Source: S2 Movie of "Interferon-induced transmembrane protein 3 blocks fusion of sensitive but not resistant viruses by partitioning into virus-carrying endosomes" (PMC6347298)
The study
The authors built a fluorescently tagged, functional version of IFITM3, an interferon-induced transmembrane protein that resides in late endosomes and lysosomes and has antiviral activity. They used it to follow single viruses and endosomes in live human lung epithelial A549 cells.

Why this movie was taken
It shows the tagged protein by itself in live cells, as a basis for the virus-tracking experiments. The A549 cells stably express IFITM3-imTFP1 (cyan fluorescent protein mTFP1 inserted inside the N-terminal region of IFITM3), displayed in blue. It is a single panel with several cells; no other marker is displayed, and the caption does not say whether virus was added. The paper's live imaging used a widefield DeltaVision microscope with a 40x oil objective, with stacks of at least three planes every 6-8 s; exact settings for this movie are not given. The printed clock runs from about 1 s to 59 min 55 s. Scale bar 11 µm.

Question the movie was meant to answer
Where is the IFITM3-imTFP1 signal within the cells, and how does it behave over time?

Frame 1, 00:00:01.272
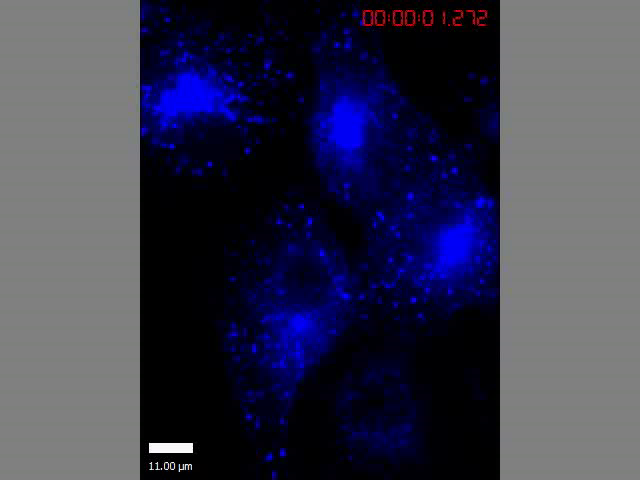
A549 cells here keep IFITM3-imTFP1 mainly on internal membranes: it crowds into a bright mass in each of three cells and dots the surrounding cytoplasm as dozens of separate puncta, with no continuous rim marking the plasma membrane. From other work, IFITM3 is a small, palmitoylated membrane protein that can reach the cell surface, where its N-terminal tyrosine motif recruits AP-2 for endocytosis and delivery to late endosomes and lysosomes. There it hinders fusion between viral and endosomal membranes, so its location decides which incoming viruses meet it.

The puncta are therefore probably late endosomes and lysosomes, though no second marker confirms this. The masses probably are the same organelles gathered by dynein near the microtubule-organizing centre, too dense for widefield imaging to separate; some Golgi or recycling-compartment protein could contribute. In the central lower cell, a weaker cluster lies beside a dim, rounded area, likely the nucleus, which excludes the organelles, while puncta reach into the tapering end of the cell. A much fainter neighbour suggests uneven expression, or a different focal height.

One frame cannot show motion. The following hour will test whether these carriers travel, exchange between periphery and centre, or stay put.

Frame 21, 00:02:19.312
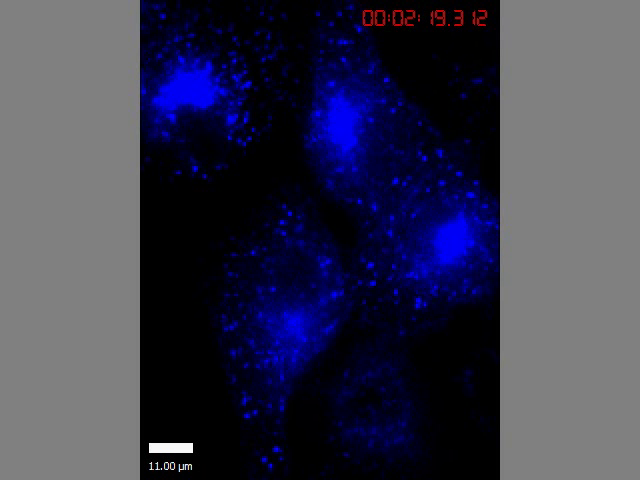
The IFITM3-positive organelles change places within tens of seconds, while the cells keep their overall arrangement. Around the mass in the upper left cell and in the tapering end of the central lower cell, the pattern of puncta differs each time. The dense masses hold their positions, and the puncta show no lasting shift toward or away from them. The masses are therefore stable as structures, though vesicles may still be exchanging with them unseen.

In other cells, late endosomes and lysosomes alternate pauses with dynein- or kinesin-driven runs of roughly a micrometre per second, and balanced traffic of that kind probably explains the reshuffling here. Individual routes cannot be followed at this spacing, and puncta moving in and out of focus would add to the apparent turnover.

In the upper left cell, puncta line the far side of a dark area beside the mass, fitting a juxtanuclear cluster. The faint neighbour now shows fine granules around a dark centre, favouring low expression over poor focus.

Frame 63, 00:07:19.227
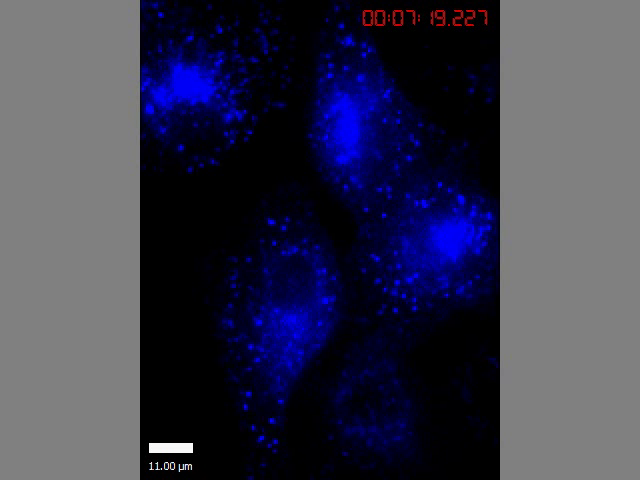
The juxtanuclear clusters of IFITM3 organelles stay in place but change outline, so my earlier "stable as structures" holds for position better than for shape. Over these five minutes the upper left cell's mass shrinks to a smaller core with a ragged flank, while the upper middle cell's mass narrows and lengthens. In the right-hand cell, the zone between the mass and the central cell fills in, whereas the puncta along the outer side, already there at the start, keep about the same number.

Organelles are probably being redistributed along microtubules around the packed centres, by shifting kinesin and dynein activity, without one common direction. A small focus change or bleaching could also shrink a saturated core, so net export is not established.

Peripheral puncta keep rearranging, including in the tapering end of the central lower cell. There, organelles now flank the dim oval more clearly, strengthening its reading as the nucleus, while the weak cluster beside it looks more diffuse. Still no continuous plasma-membrane rim appears.

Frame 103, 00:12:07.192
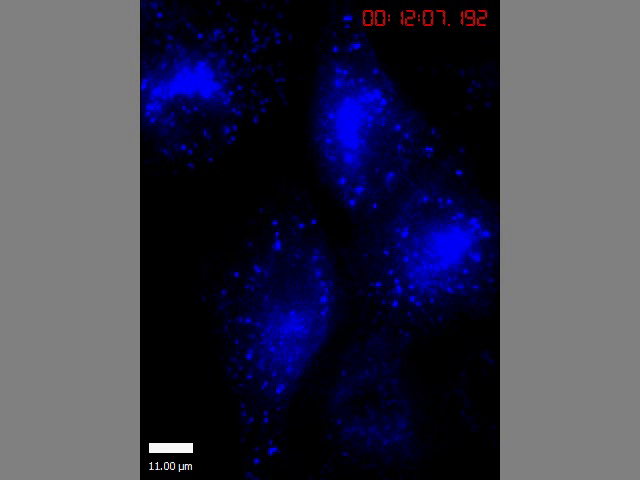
The IFITM3 organelles now regroup around their juxtanuclear clusters, and the right-hand cell's cluster itself begins to move. Its centre shifts nearly 3 µm toward the central and faint cells and its outline lengthens. The scattered puncta on the side facing the central cell become sparser, the zone just around the mass fills in, and the outer side empties. In the upper middle cell, puncta build up on the flank away from the central cell from about the eighth minute, forming a bright shoulder joined to the mass by the eleventh. The upper left cell's mass spreads into a band along the dark, probably nuclear, area.

A modest excess of dynein-driven inward movement could explain the filling, but no single carrier can be followed into a mass. In the right-hand cell, a shift of the microtubule-organizing centre or of the nucleus would move the whole population instead. Focus drift or bleaching could also thin the periphery, and the faint neighbour dims slightly too, but its unmoved outline argues against stage drift.

In the central lower cell, puncta still rearrange around the nucleus and occupy the tapering end, so inward gathering is not uniform.

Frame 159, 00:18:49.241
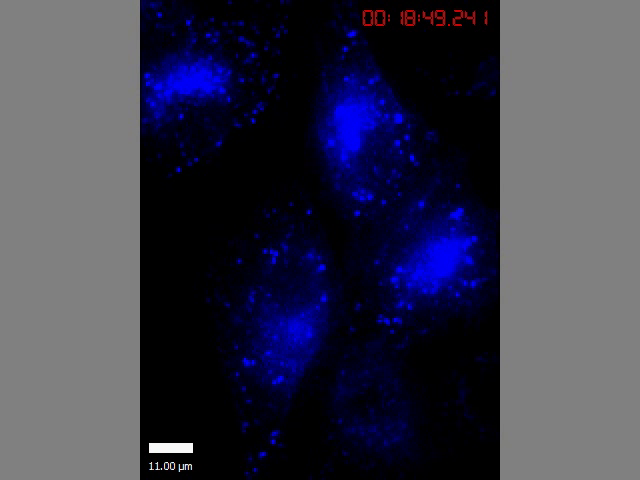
The IFITM3 organelles keep redistributing within each cell, and the right-hand cell's whole cluster travels. Its centre shifts almost 4 µm further toward the central and faint cells, about 0.6 µm per minute, and it stretches toward the central cell while small groups of puncta appear beyond it. That is far slower than a motor-driven vesicle, so the organelles are probably being carried with a moving microtubule-organizing centre or along a turning nucleus.

In the upper middle cell, the shoulder's bright knot resolves into discrete puncta from about the fifteenth minute, along a dimmer zone that may be the nucleus. The flank keeps about the same total signal, so these organelles spread apart locally without clearly leaving.

Puncta also gather briefly. In the central lower cell, a bright spot above the nucleus at about fifteen and a half minutes gives way to several neighbouring puncta. That fits organelles that touch or tether and then separate better than permanent fusion, although new arrivals or focal changes could look similar. In other cells, late endosomes and lysosomes make such brief contacts, sometimes exchanging content (PMC5026700).

The upper left cell loses puncta beneath its band but keeps them near its margin.

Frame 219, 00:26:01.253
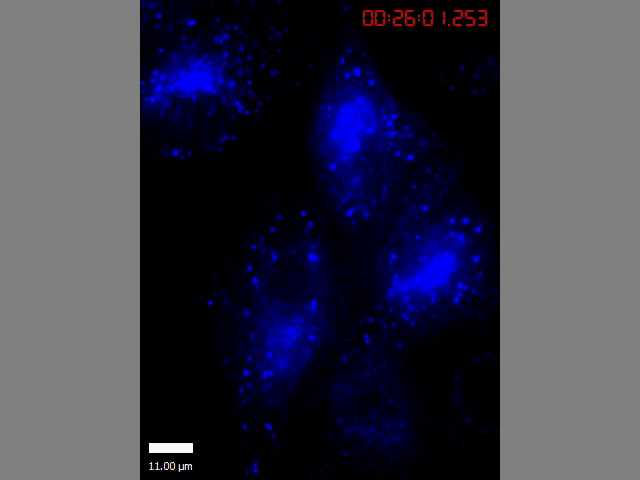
The cells close the gap between them while the right-hand cell's IFITM3 cluster goes on shifting. The cell-free space between the central cell and its two upper neighbours shrinks from roughly 55 µm² to almost nothing by 26 minutes. Thin cell margins have probably spread into it, since weak signal appears there while the cells around it fade.

In the right-hand cell, the cluster's centre moves another 3.6 µm, more than 7 µm since 12 minutes. The mass, already stretched toward the central cell, packs into a narrower slanting band by about 22 minutes and keeps that form, with a dimmer zone along one side that may be the nucleus. A moving microtubule-organizing centre or a turning nucleus could reposition it, perhaps as contacts with neighbours change, but no marker reports either. The neighbouring cells' clusters shift much less.

Small groups elsewhere remain temporary. At the lower end of the upper middle cell, grouped puncta disperse by about the twenty-first minute, and a new row gathers nearby at about twenty-five minutes. This fits a region where carriers repeatedly pause or tether, but does not show that the same organelles return.

In the central lower cell, puncta still flank the dim nucleus, while fewer occupy the tapering end.

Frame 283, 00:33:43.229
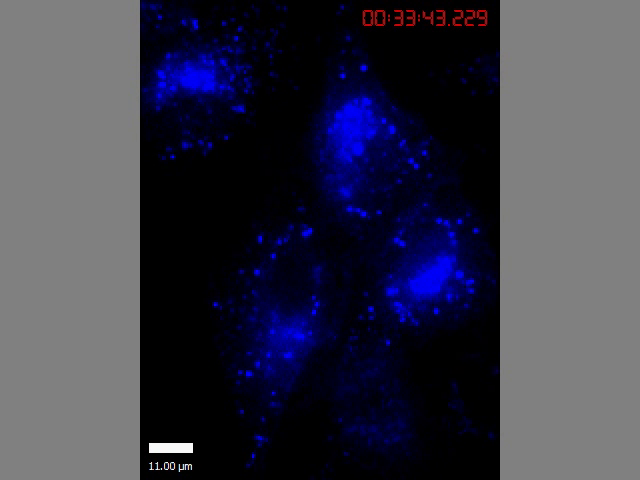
The IFITM3 organelles now spread out of the right-hand cell's packed cluster, so the band I said kept its form does not last. From about the thirtieth minute its extension toward the central lower cell breaks up into separate puncta, leaving a shorter core. Other puncta arc around the dim zone beside it, supporting a nucleus bordered by the cluster. The upper middle cell's mass also looks grainier, as expected of many packed vesicles rather than one large compartment, though better focus could help reveal them.

In the central lower cell, one bright spot beside the nucleus stays put until about the thirtieth minute, then shifts roughly 6 µm toward the cell's upper end. If it is the same organelle or tethered group, its net speed is only about 0.03 µm per second, suggesting brief runs between pauses, or reversals, rather than one sustained motor-driven run.

Puncta re-enter this cell's tapering end only briefly, at about 32 minutes, and it ends with no more of them than at the start of the interval.

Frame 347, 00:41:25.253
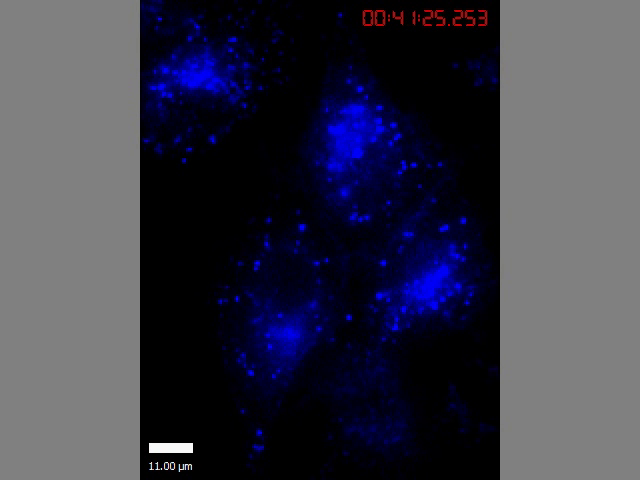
The IFITM3 organelles of the upper middle cell briefly line up between the dense mass and a bright spot at the cell's lower end. By about 37.5 minutes they form a file roughly 10 µm long, bordering the probable nucleus. It thins a minute later and is gone by about 40 minutes, while the spot remains. Several carriers probably shared one microtubule bundle beside the nucleus, but their direction cannot be read, and a tubular endosome cannot be excluded.

The right-hand cell's core ends looser, with separate puncta crowding its margin, so packing and loosening alternate there.

In the central lower cell, the bright spot I followed toward the upper end now stays within about 2 µm for nearly eight minutes. If it is the same organelle or group, this supports long pauses, probably tethering, between short moves. This cell's weak juxtanuclear cluster becomes a little more compact as its tapering end thins again, though bleaching or focus could contribute to the thinning.

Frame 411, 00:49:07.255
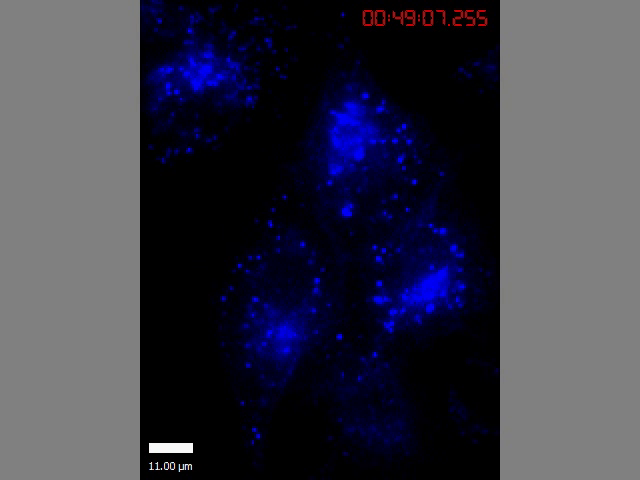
The IFITM3 organelles now border the nuclei more clearly, most of all in the central lower and right-hand cells. By about 45 minutes, puncta curve around the central cell's dim oval. By 49 minutes, the right-hand cell has rows on both sides of its dim zone, with its mass again a compact band along a third side. The nucleus probably acts as a barrier, with carriers passing or pausing along microtubules that curve around it, and no net outward flow is needed.

In the upper middle cell, the bright spot moves about 3 µm away from the mass in the first minute or so, then barely moves for several minutes. It lengthens near 48 minutes, then becomes a larger spot slightly farther out. Two organelles may have docked or fused, though overlap could look the same. Such long pauses match those in the central cell.

Where the cells now touch, faint lines mark their borders. One between the upper middle and right-hand cells was already present earlier; another becomes distinct between the upper middle and central cells from about 43 minutes, where the gap had closed. Lines lasting at cell borders probably report a little surface IFITM3 where two membranes lie together, although fading haze helps to reveal them and thin tubules are not excluded.

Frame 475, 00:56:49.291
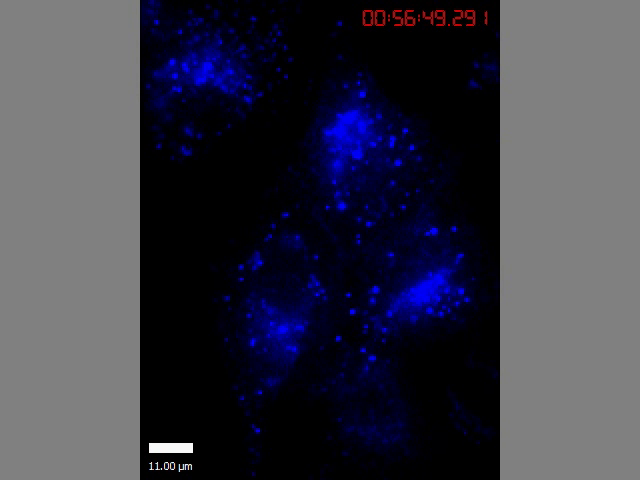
The IFITM3 organelles keep making and breaking contacts, which weakens one of my earlier readings. In the upper middle cell, one punctum leaves the mass at about 49 minutes, covers about 3.5 µm toward the enlarged spot in a minute and a half, then hovers just short of it. Its mean speed, about 0.04 µm per second, again points to short runs with pauses. Other puncta line up behind it, so this short file is at least partly fed outward from the mass, probably along a reused microtubule route.

The enlarged spot, which I thought might have formed by docking or fusion, lengthens and resolves into two puncta by about 53 minutes. Two puncta close up again near 55.5 minutes, and by the end one brighter spot has a fainter neighbour. Reversible tethering therefore fits better than fusion, though new arrivals from the file and overlap in depth remain possible.

In the right-hand cell, the compact band persists while its rows of puncta break up. More puncta now lie toward the central cell and near the faint neighbour, probably after outward movement, though some could belong to that neighbour.

In the central cell, small groups form beside the nucleus and at the far margin. The faint line persists along its border with the upper middle cell, favouring surface IFITM3 over transient tubules.

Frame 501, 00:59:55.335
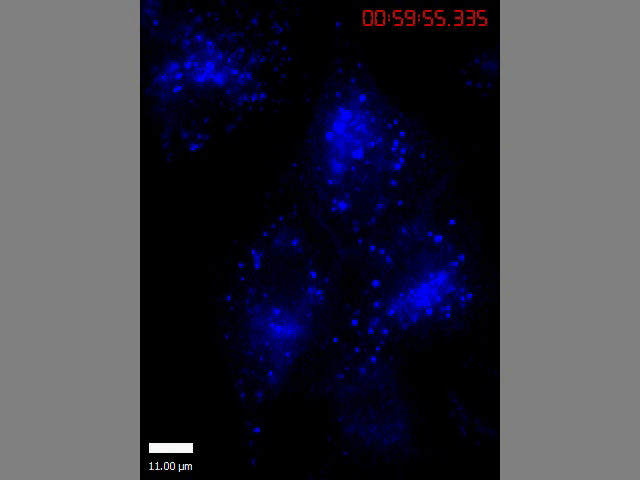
The IFITM3 organelles end the hour still exchanging neighbours, but more slowly. In these last minutes about 70% of isolated bright puncta remain within 1 µm over half a minute, against about half in the first minutes. More of them are probably tethered or paused; a gradual effect of light exposure, or sharper contrast as haze fades, could contribute.

In the upper middle cell, the file leading to the spot at its lower end thins within about a minute, and the spot gains several small companions. Some carriers may have stopped and tethered there. On the side facing the right-hand cell, scattered puncta draw into a loose, curved row about 10 µm long in the last half minute or so, probably along a shared microtubule path. A bright punctum at the mass's edge stays put throughout, so neighbouring organelles differ in mobility.

The right-hand cell's band persists, about 15 µm from where its cluster lay at 7 minutes. The faint line along the central cell's upper border remains, but no cell develops a continuous rim. IFITM3 therefore stays mainly on a mobile, probably late endosomal and lysosomal population, where arriving viruses could meet it, though no virus is shown here.

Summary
IFITM3-imTFP1 moves with a mobile organelle population, probably late endosomes and lysosomes, that gathers in a juxtanuclear cluster and spreads as puncta. Three A549 cells have a dense cluster from the start, and the central lower cell a weaker one. Puncta change pattern within tens of seconds, probably by dynein and kinesin runs with long pauses, and hold their positions longer as the hour goes on. Clusters change outline by 7 min, and a shoulder of puncta gathers beside the upper middle mass from about 8 to 11 min, then resolves into separate puncta without clear loss of signal. The right-hand cell's cluster travels about 10 µm between 7 and 26 min and about 15 µm by the end, while narrowing into a band by 22 min, loosening from 30 min and becoming compact again by 49 min. The cell-free gap beside the central cell closes between about 15 and 26 min. In the upper middle cell, a file of puncta forms near 37.5 min, one punctum leaves the mass at 49 min, and an enlarged spot resolves into two puncta by 53 min.

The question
The movie answers this partly. It clearly shows IFITM3-imTFP1 concentrated in juxtanuclear clusters and scattered cytoplasmic puncta, with weak signal over nuclei and no continuous plasma-membrane rim; the frames at 0, 26 and 60 min show this. Faint lines at cell-cell borders, clearest after about 43 min, suggest a small surface pool. Behaviour is also clear at population level: puncta rearrange constantly while clusters persist and remodel (compare 12, 26 and 49 min). With one image about every 7 s, isolated bright puncta can be followed for a while, but fast runs, directions within the clusters and fusion remain uncertain. Without a second marker, organelle identity rests on other work. With no virus displayed, antiviral function is not tested.

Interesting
1. The right-hand cell's cluster moves about 15 µm from 7 min to the end, mostly before 40 min, while its neighbours' clusters shift about 2-7 µm and the faint cell's outline stays put. It ends beside a dim zone, probably the nucleus. The centrosome may have repositioned, carrying its dynein-gathered organelles, or the nucleus may have rotated or moved, perhaps as the cells met and closed the gap. The shift is certain, the cause is not. Imaging centrin, DNA and microtubules together, with nocodazole or dynein inhibition, would test it.

2. Puncta slow down over the hour in all four brighter cells: the share staying within 1 µm over about 30 s rises from roughly half to 70%, and over 2 min from about a fifth to nearly a half. Their apparent size does not grow, and their number is nearly steady once fading is allowed for, so general coarsening is not supported. Light stress, more tethering or a real change in transport could explain the slowing; improving contrast may add to it. Moderate confidence. Repeating at several light doses, with a late-endosome marker, would separate these.

3. Some bright puncta stay put for minutes while neighbours rearrange, and two puncta beside the upper middle mass separate and close again between 53 and 55.5 min. This could reflect tethering, perhaps at ER or lysosome contacts, with moderate confidence; in other cells ER contacts restrict endolysosome movement (PMC8316374). Fast volumetric tracking with ER and LAMP1 markers, plus depletion of HOPS or ER-contact proteins, would test it.

